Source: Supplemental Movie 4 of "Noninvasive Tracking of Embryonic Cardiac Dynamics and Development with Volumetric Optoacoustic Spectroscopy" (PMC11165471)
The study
The authors image mouse embryos through the abdomen of isoflurane-anaesthetised pregnant CD-1 mice with volumetric optoacoustic imaging (pulsed laser light absorbed by tissue produces ultrasound, from which a 3D image is rebuilt), to study embryo anatomy and heart function.

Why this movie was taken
It tests imaging of two embryos from one litter at once, at gestational day 16.5, untreated. One panel, no label-free structure marked: signal at 800 nm, where oxygenated and deoxygenated haemoglobin absorb about equally, reports total blood. Black-red-yellow scale, yellow being strongest. Volumes were acquired at 25 per second without averaging; resolution is about 0.1 mm. Scale bar 2 mm; the white box is about 15 mm wide by that bar. No clock is printed. The first and last frames look like different viewing angles, so the displayed volume may be turned during the movie; the legend does not say so. The legend mentions placenta, abdominal, heart and spinal regions, but none is labelled in the frames. Identification follows the file caption; file numbering is not decisive.

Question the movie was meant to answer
What can be seen of the structure of two littermates in one field of view, and which parts, if any, change over time?

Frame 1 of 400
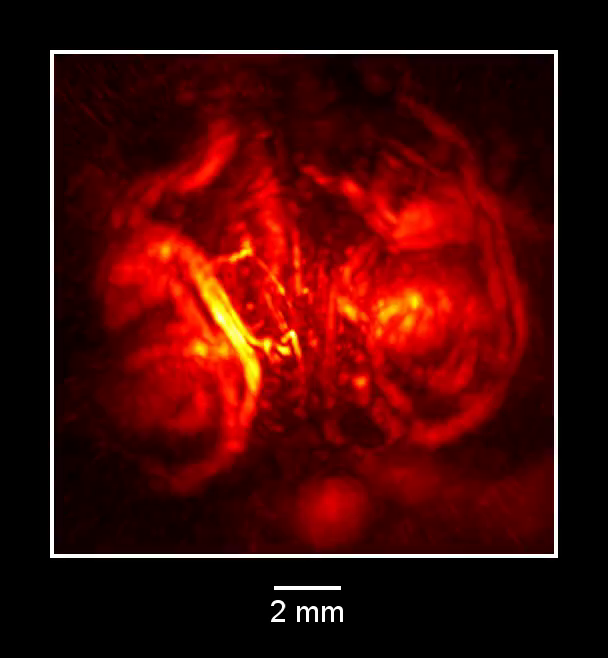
Two littermates at day 16.5 lie side by side in the uterus of their anaesthetised mother, each with its own blood circulation. At this stage, as known from other work, a four-chambered heart drives blood through the body and along the umbilical vessels to the placenta, where oxygen passes from maternal blood without the two bloods mixing; the fetal liver, the main blood-forming organ, is also rich in blood. Haemoglobin provides the contrast, so the map shows where blood pools or runs in large vessels, not how oxygenated it is, and signal also falls as light weakens with depth.

Two blood-rich masses, each spanning roughly 10 mm, face each other across a darker zone threaded by fine, kinked vessels, which could be maternal (uterine or abdominal wall) or extraembryonic. One mass is bordered by a straight, closely paired vessel tract about 4 mm long, the strongest signal, possibly a major trunk or umbilical vessel. The other holds a mottled blood-rich core within long curved bands, perhaps heart or liver inside the body wall, or placenta and membranes. One frame cannot settle these identities or show beating. Acquisition at 25 volumes per second should be fast enough to reveal a heartbeat, so rhythmic local change would help identify a heart.

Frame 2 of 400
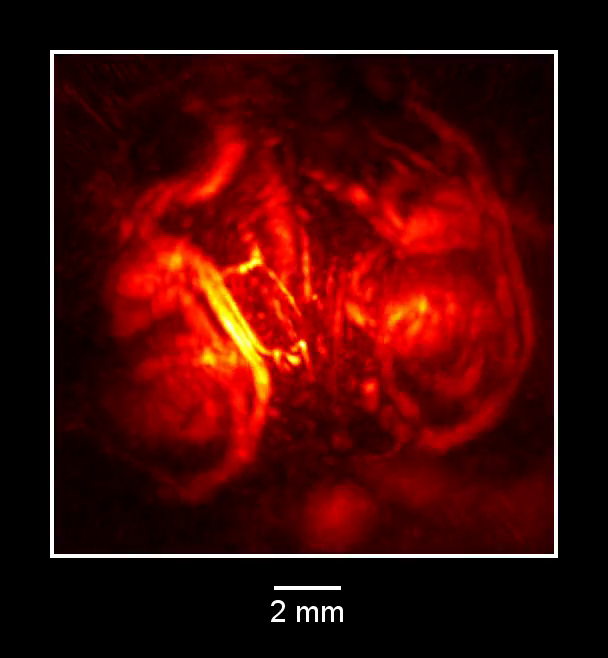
Both littermates and the vessels between them shift together in the same direction, most likely because the mother's breathing carries the uterus, although a turn of the displayed volume would also move everything at once. The kinked vessels and the paired tract move about 0.4 mm and keep their shape and connections, while the outer band of the opposite littermate moves somewhat less. Such unequal shifts would fit tissue at different depths responding differently to a breath, but a change of viewing angle would produce them too.

Neither embryo shows a local change that stands out from this shared movement. The mottled blood-rich core travels with its surroundings without clearly filling or emptying, and its small brightness differences are not enough to mark a heartbeat. A fetal heart would have to reveal itself as a repeated local change that remains once this bulk motion is discounted.

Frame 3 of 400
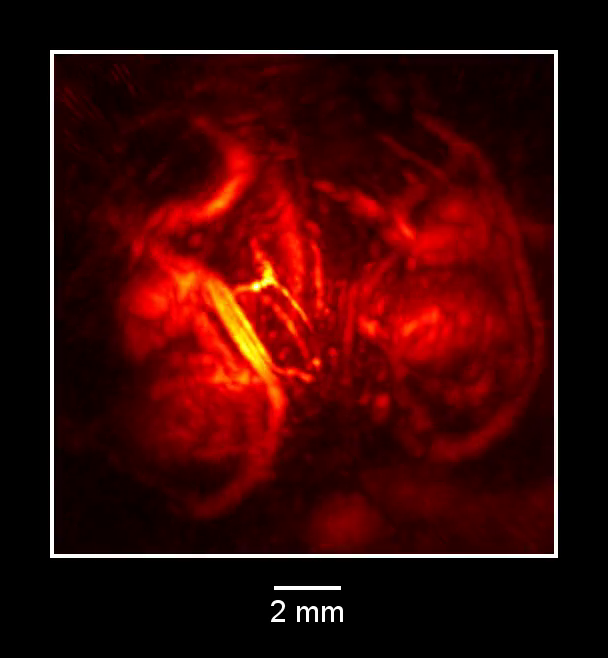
Both littermates are carried further as a unit, and this step is larger than the last. The branched fine vessels and the paired tract move about 0.7 to 0.8 mm, the opposite littermate's core about 0.5 mm and its outer band slightly less. If the frames are consecutive volumes, 40 ms apart, the tissue is moving at well over 10 mm per second. That would fit the quick thrust of a maternal breath, probably the diaphragm pushing on the uterus, though a turn of the displayed volume is not excluded.

The vessels keep their branching, but the blood signal along them is redistributed: the curved vessel above the first littermate can be followed further, a second fine vessel looks more continuous, and the kinked end near the tract fades. The opposite littermate's mottled core also dims, as do several other regions. Tissue shifting in depth or blurred by motion would explain this better than blood leaving one organ, so the dimming is not evidence of a heartbeat.

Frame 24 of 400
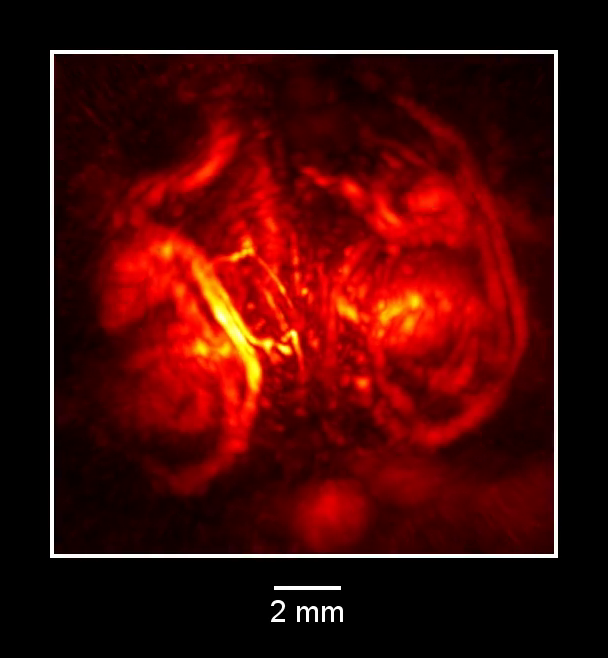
The littermates and the vessels between them reach the end of the push at frame 4 and then recoil, which strengthens the reading of a maternal breath. The fine vessels travel back about 0.8 mm within four frames, near 0.16 s if these are consecutive volumes, and slow sharply after that. The kinked vessel end that had faded regains its signal in the same steps, as expected if tissue had been briefly blurred or displaced rather than drained of blood. In other anaesthetised mice, short breaths separated by long pauses are typical. During the pause all tissue drifts sideways by roughly 0.4 mm, from a slow shift of mother or probe or a turning view.

Once the recoil eases, both littermates show what is probably a beating heart. In the opposite one, a patch beside the mottled core fills around frames 11 and 20, and a spot farther from the core brightens in between. In the first, beyond the upper end of the paired tract, a lower lobe is fullest around frames 7 and 16 while an upper lobe brightens in between. The core and tract change only slowly, so shared motion cannot explain this exchange, while atrial and ventricular filling would.

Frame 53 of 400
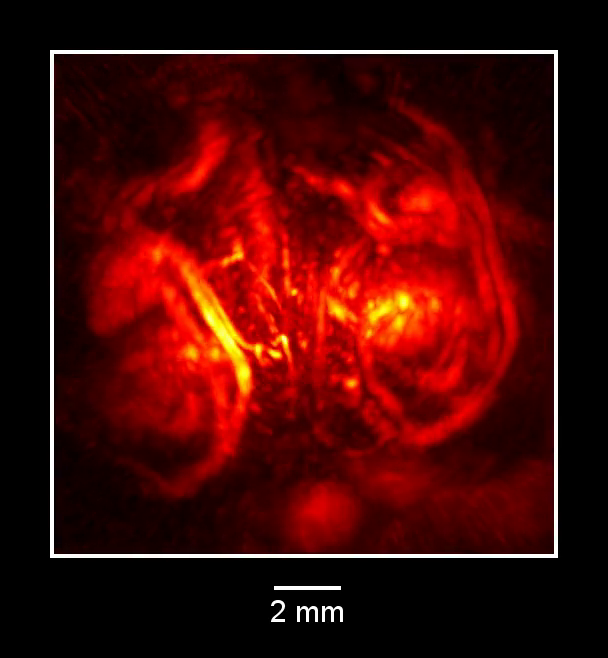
Both littermates' probable hearts keep beating through the pause, and the opposite one shows it best. Beside the mottled core, across a thin dark band, a patch a little over 1 mm across is full around frames 30, 39 and 49; a spot farther from the core is brightest around frames 25, 34 and 44. The two regions alternate with a narrow dark line between them and pass through intermediate stages from volume to volume, so no faster beat is hidden. If volumes are consecutive, the cycle lasts about 9.6 volumes, or 0.38 s, close to 155 beats per minute. Other mouse fetuses under isoflurane averaged about 148 at day 14.5 and 206 at day 17.5 (PMC3951091). The patch nearer the core may be ventricle and the other atrium.

The first littermate's lower lobe fills around frames 26, 36 and 45 at nearly the same rate but out of step with its sibling, so each heart probably keeps its own rhythm.

The mottled core stays steadily bright and could be the adjacent liver. All tissue drifts slowly the same way. At the end the fine vessels dim and reverse by about 0.2 mm, perhaps the start of another maternal breath.

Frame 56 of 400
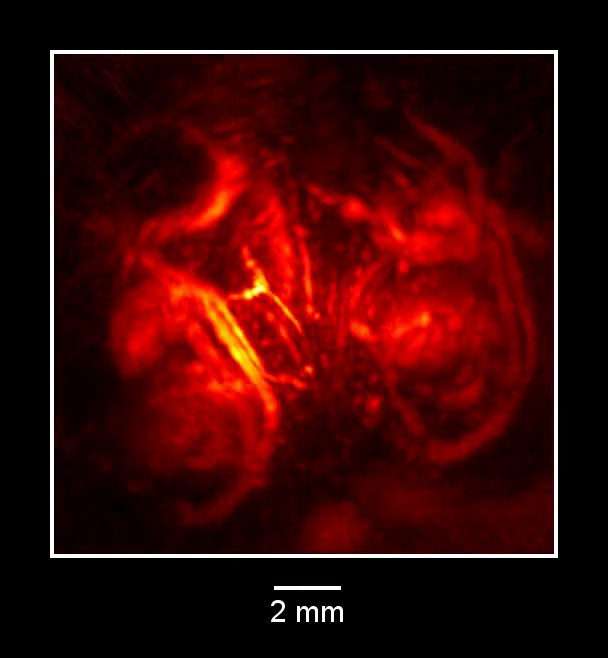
The mother probably takes her next breath here, pushing both littermates and the uterine tissue around them. The branched fine vessels travel about 1.2 mm, with the middle step nearly twice as large as those on either side; at 25 volumes per second that peaks near 15 mm per second. The first littermate's paired tract moves almost as far, about 1.1 mm, while the opposite littermate moves about 0.8 mm as one piece, core and outer bands alike. The breath therefore displaces the two littermates unequally.

The first push's signature returns: the curved vessel brightens and can be followed beyond its branch point, while the kinked end near the paired tract and the opposite littermate's core dim. This recurrence favours breathing over a steadily turning view, with reversible shifts in depth or light delivery rather than blood loss. The two pushes are about 52 volumes apart, roughly 2.1 s or 29 breaths per minute, slow but plausible under isoflurane.

The opposite littermate's heart keeps its rhythm under the push: its patch nearer the core is at its emptiest around frame 54, midway between two fillings.

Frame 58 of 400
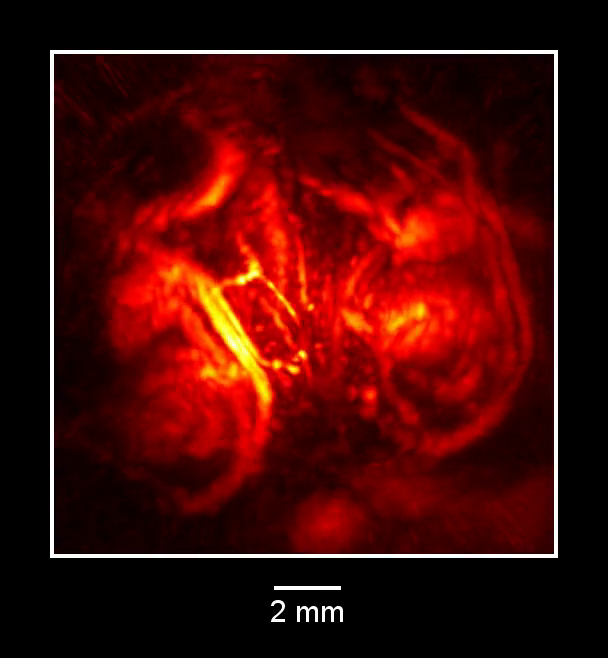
The maternal breath probably enters its release here, letting the uterus and both littermates recoil. The branched fine vessels move slowly at first, about 0.2 mm, then roughly 0.3 mm in the next step, near 8 mm per second if volumes are consecutive. A slow start followed by a quicker slide fits the turning point of a breath better than a steady turn of the view. The opposite littermate's core and outer bands both return about 0.3 mm over the two steps, again as one piece and less than the fine vessels.

Blood signal recovers with this motion, as after the first push: the kinked vessel end, the paired tract and the mottled core all strengthen together. Such widespread recovery points to restored depth, light or sharpness rather than blood refilling each organ.

The opposite littermate's probable heart also refills. Its separate upper spot gives way to a broader, more continuous patch beside the core in the last step. The recoil alone could suggest this, but the filling comes about 9 to 10 volumes after the one near frame 49, just when the heartbeat predicts it.

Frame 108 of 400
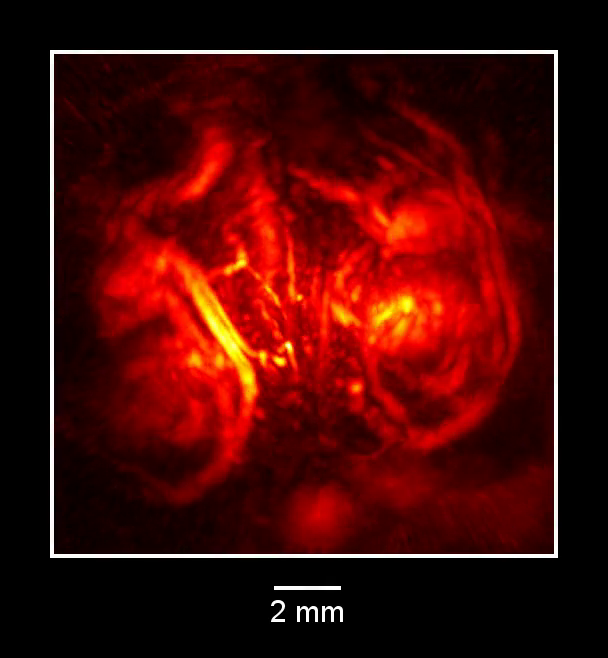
The mother probably completes one breathing cycle here while both littermates' hearts beat steadily through the pause. The opposite littermate's patch beside the core is full around frames 59, 69, 78, 88, 98 and 108, and its upper spot brightens between each. That is five cycles, or about 0.39 s each and 153 beats per minute if volumes are consecutive. The first littermate's lower lobe fills around 64, 74, 83, 94 and 103, so the siblings beat at almost the same rate but not together. The core beside the opposite heart shows no such alternation.

The uterus recoils, rests, then begins another push. The fine vessels' branch point travels about 0.5 mm back early on, creeps further at a shrinking pace, then reverses by about 0.5 mm at the end while the kinked vessel end and the opposite littermate's core dim again. This third push starts just over 50 volumes after the second, roughly 2.1 s. That regularity supports a maternal breathing rhythm of about 29 per minute, and the reversal cannot come from a steadily turning view alone.

During the pause, the opposite littermate's core strengthens and the paired tract's upper end weakens, as in the earlier pause, so slow tissue settling may contribute.

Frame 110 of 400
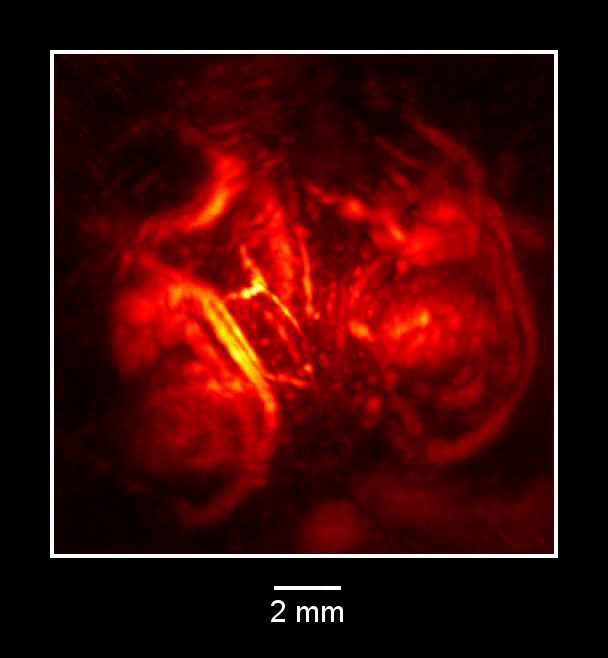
The third maternal breath drives through its fastest phase and begins to slow, pushing the uterus and both littermates along the same path as before. The fine vessels' branch point travels almost 0.6 mm, then about 0.3 mm; if volumes are consecutive, that is a drop from near 15 to 8 mm per second, as expected near the end of an inspiratory thrust. The opposite littermate moves about 0.7 mm in all, its core and outer bands together, and the fine vessels about 0.9 mm, so the breath again displaces the two sides unequally.

The curved vessel beyond the branch point reappears while the kinked end and the mottled core dim. A third repetition makes a reversible shift in tissue depth or light delivery the best explanation.

The opposite littermate's probable heart changes from one full patch to a weaker, fragmented one with a separate upper spot. Its neighbour dims too, but the emptying starts on schedule after the filling at frame 108, so ejection from the patch beside the core is the likely cause.

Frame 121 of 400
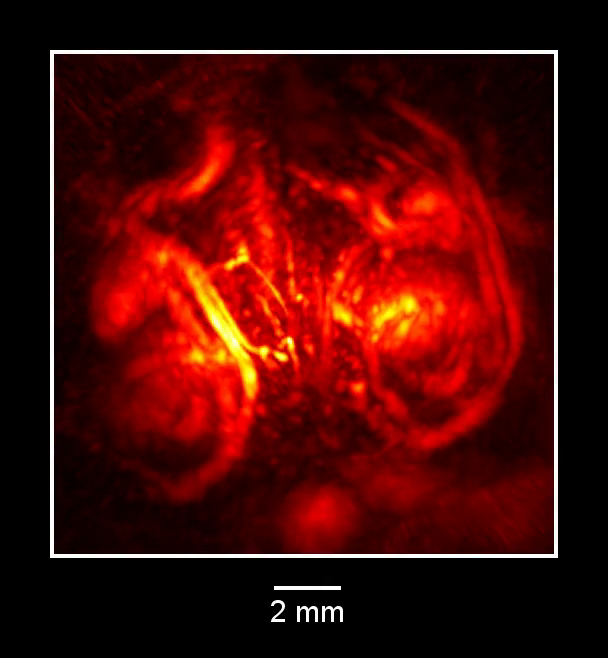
The third maternal breath releases and the uterus settles into another pause. The fine vessels' branch point recoils about 0.5 mm, then 0.3 mm, so about 0.75 mm of its 1 mm return occurs within four frames (0.16 s if consecutive) before it slows to a creep. The opposite littermate's core returns less, about 0.6 mm.

Blood signal recovers unevenly: the kinked end and paired tract strengthen in the first step, while the curved vessel beyond the branch point fades only in the next. This staggered exchange fits vessels shifting differently in depth better than blur alone, and argues against refilling.

The opposite littermate's probable heart becomes easier to judge once motion slows. The patch beside the core empties by frame 113, broadens to full around 117, then gives way to its upper spot by the end, while the neighbouring core stays bright. This is filling followed by ejection over about 0.2 s each, in step with the cycle of about 0.38 s seen during the earlier pauses, so the breath did not disturb the beat.

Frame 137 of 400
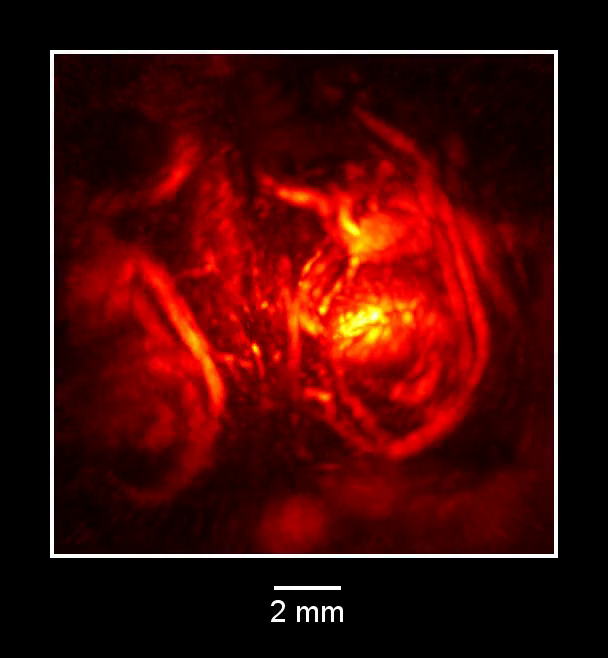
The opposite littermate's probable heart completes a beat and fills again. The patch beside the core is reduced while its upper spot is bright, grows to full by frames 126 to 127, gives way to the upper spot by 131 to 132, then is full again at 136 to 137. Filling to filling takes 9 to 10 volumes, or about 0.38 s if consecutive, close to 155 beats per minute as in the earlier pauses. The neighbouring core, possibly liver, brightens steadily without this alternation.

Everything else slides about 1 mm the same way, accelerating but reaching only about 2 to 3 mm per second, far slower than a breath and out of step with the breathing rhythm. Both littermates keep their spacing; the opposite one brightens while the first and the fine vessels fade. The probe or mother probably shifted, changing light and sensitivity, and each volume seems to be scaled to its own brightest point, so blood passing between littermates is not needed. The sideways drift I ascribed to a turning view may share this cause.

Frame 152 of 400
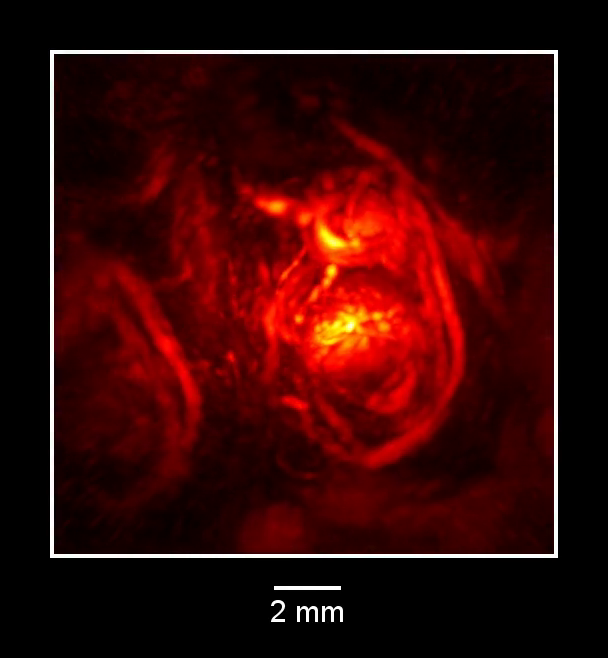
Both littermates keep sliding together through the pause between maternal breaths, by about 0.7 mm, with the core, paired tract and outer bands keeping nearly the same spacing. The speed stays near 1 to 3 mm per second if volumes are consecutive, and eases in the last few. No push appears, as expected if the next breath is due about 50 volumes after the third. This supports a slow probe or maternal shift: the first littermate and fine vessels keep fading, while small beaded vessels between the opposite littermate's probable heart and its core, possibly liver, become clearer.

The probable heart goes from a full patch to a reduced one by about frame 142, fills around 145 to 147, then breaks up again. Full-to-full takes 8 to 10 volumes (0.32 to 0.4 s), compatible with the earlier beat, though the shifting view makes timing rough. A bright crescent along its edge persists and thickens while the patch varies, so it may be a separate blood compartment, perhaps an atrium or great vessel, but its identity is unproven.

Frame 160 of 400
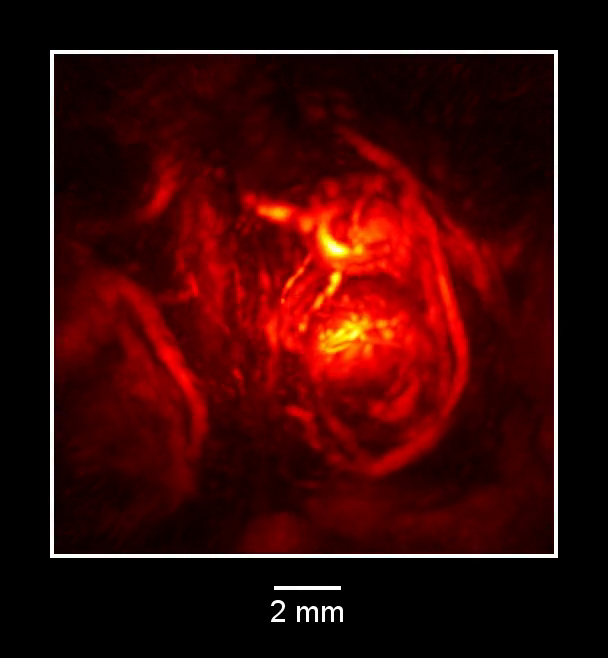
The opposite littermate's probable heart runs through one beat, and two neighbouring regions trade blood signal during it. The patch on the far side of the bright crescent fades by frames 155 to 157 while the area between the crescent and the core fills; by 159 to 160 the far patch returns and the nearer area empties. An atrium and ventricle filling in turn would look like this, though one chamber shifting or twisting could too. The crescent persists throughout, so it does not mark the beat.

The area nearer the core is full around frame 156, ten volumes after the filling near 146, or about 0.4 s if consecutive. The beat therefore stays near 150 to 155 per minute despite the shifted view, and consecutive volumes leave no room for a faster hidden beat.

Surrounding tissue barely moves until the last step, when the fine vessels jump about 0.3 mm and the core, possibly liver, moves less and dims slightly. Falling roughly 50 volumes after the third push, this is probably the start of the mother's fourth breath.

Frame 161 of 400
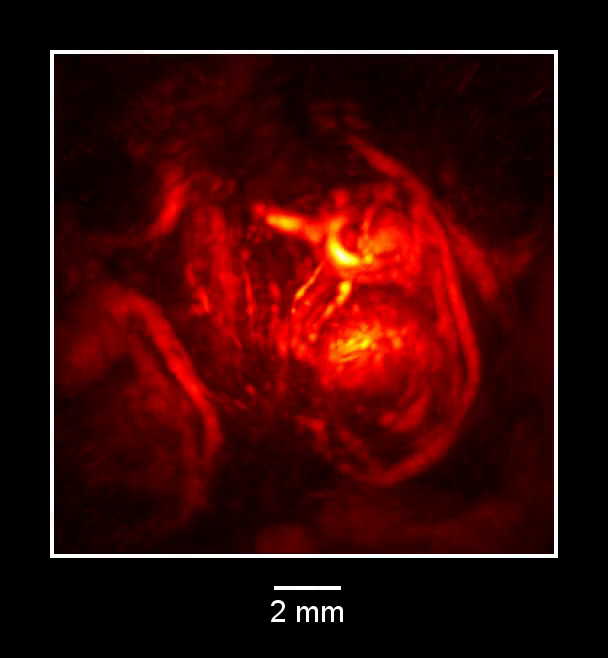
The mother's fourth breath, suspected from the small jump just before, now appears to be in its fast phase, pushing both littermates and the uterine tissue together. The branched fine vessels travel about 0.5 mm in one step, near 13 mm per second if the volumes are consecutive, and the first littermate's tract slightly less. The opposite littermate's probable heart, core and outer bands move about 0.4 mm. Its start about 50 volumes after the third push supports a breathing rhythm near 30 per minute.

The earlier signature also returns: the curved vessel above the kink reappears, the kink's branch toward the tract fades, and the core, possibly liver, dims. The bright crescent by the probable heart does not dim but extends along its upper limb. Such opposite changes within one littermate fit uneven displacement in depth better than overall light loss.

The patch beyond the crescent stays similarly full, so no beat phase can be read from this single step.

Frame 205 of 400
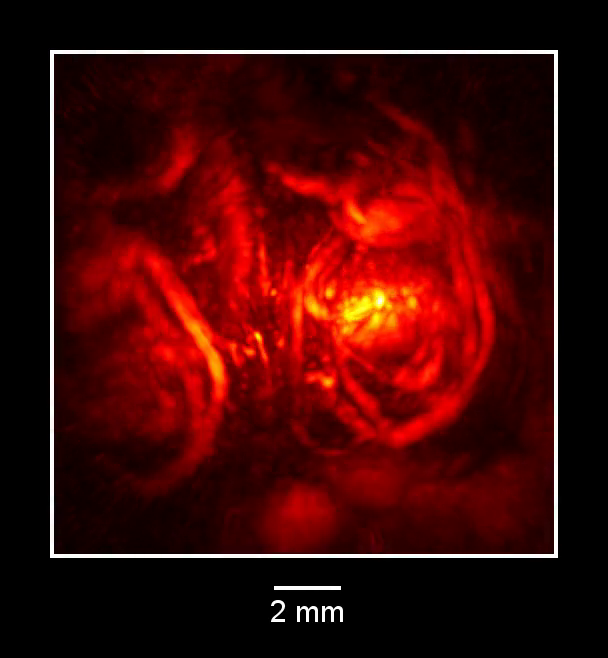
The mother's fourth breath peaks at frame 162 and releases, the fine vessels recoiling about 0.7 mm by 166. A slow shift of the mother or probe then slides the field first one way across both littermates and back. The core, possibly liver, ends about 1 mm sideways by frame 190 while the first littermate and the intervening vessels fade; it then returns at roughly 3 mm per second if volumes are consecutive. By the end the first littermate's tract and the intervening vessels shine strongly again while spacing between littermates is nearly kept, so the fading reflected light and detector sensitivity, not blood loss. The return starts well before the fifth breath, due near frame 212, so breathing is a poor explanation.

The opposite littermate's heart beats throughout. The region nearer the core fills around frames 165, 175, 184, 194 and 204, still about 0.4 s apart, though the swing is weaker in this view. The first littermate's heart slips to the edge of the imaged volume and out of it for part of the slide.

Beside the core, the beaded vessels give way to curved vessels hugging its margin and a thin loop appears below, as expected if other depths now dominate. The crescent shrinks to a short remnant beside a broad patch, from the altered view rather than ejection.

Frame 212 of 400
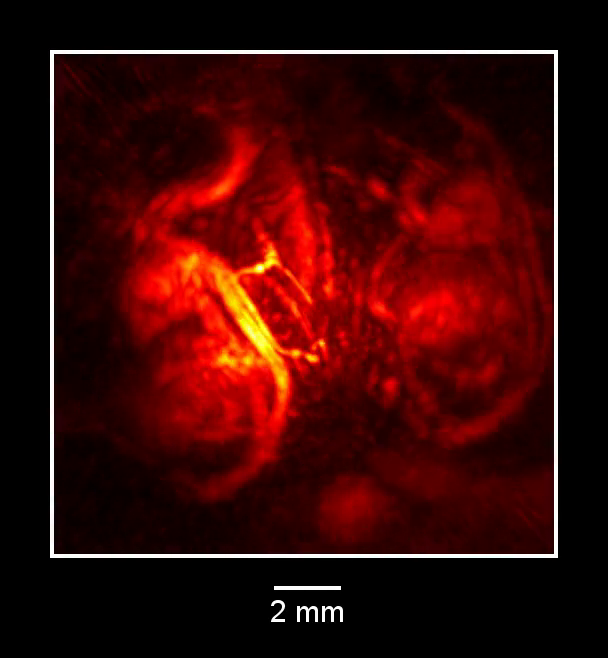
The mother's fifth breath probably arrives on top of the slow slide already under way. Through frame 211 both littermates keep moving together, the steps growing from roughly 0.15 to 0.35 mm, or about 4 to 9 mm per second if volumes are consecutive. In the final step the fine vessels' branch point jumps about 0.6 mm along a new slant, the kinked end fades and the vessel beyond the branch point sharpens, repeating the earlier breath signature. Falling about 50 volumes after the fourth push, it fits the 2 s rhythm.

The core, possibly liver, dims from frame 207 while the first littermate brightens, before this jump, so slow repositioning under the light explains that exchange better than a breath or shifting blood.

The first littermate's tract now resolves into parallel strands with fine vessels meeting it at two points. An artery–vein pair with branches is plausible, though overlap in depth could mimic the junctions. Both hearts beat on: the first littermate's lower lobe, back in view, is full near frame 208, and the dimmer opposite heart's region nearer the core is at its emptiest near 209.

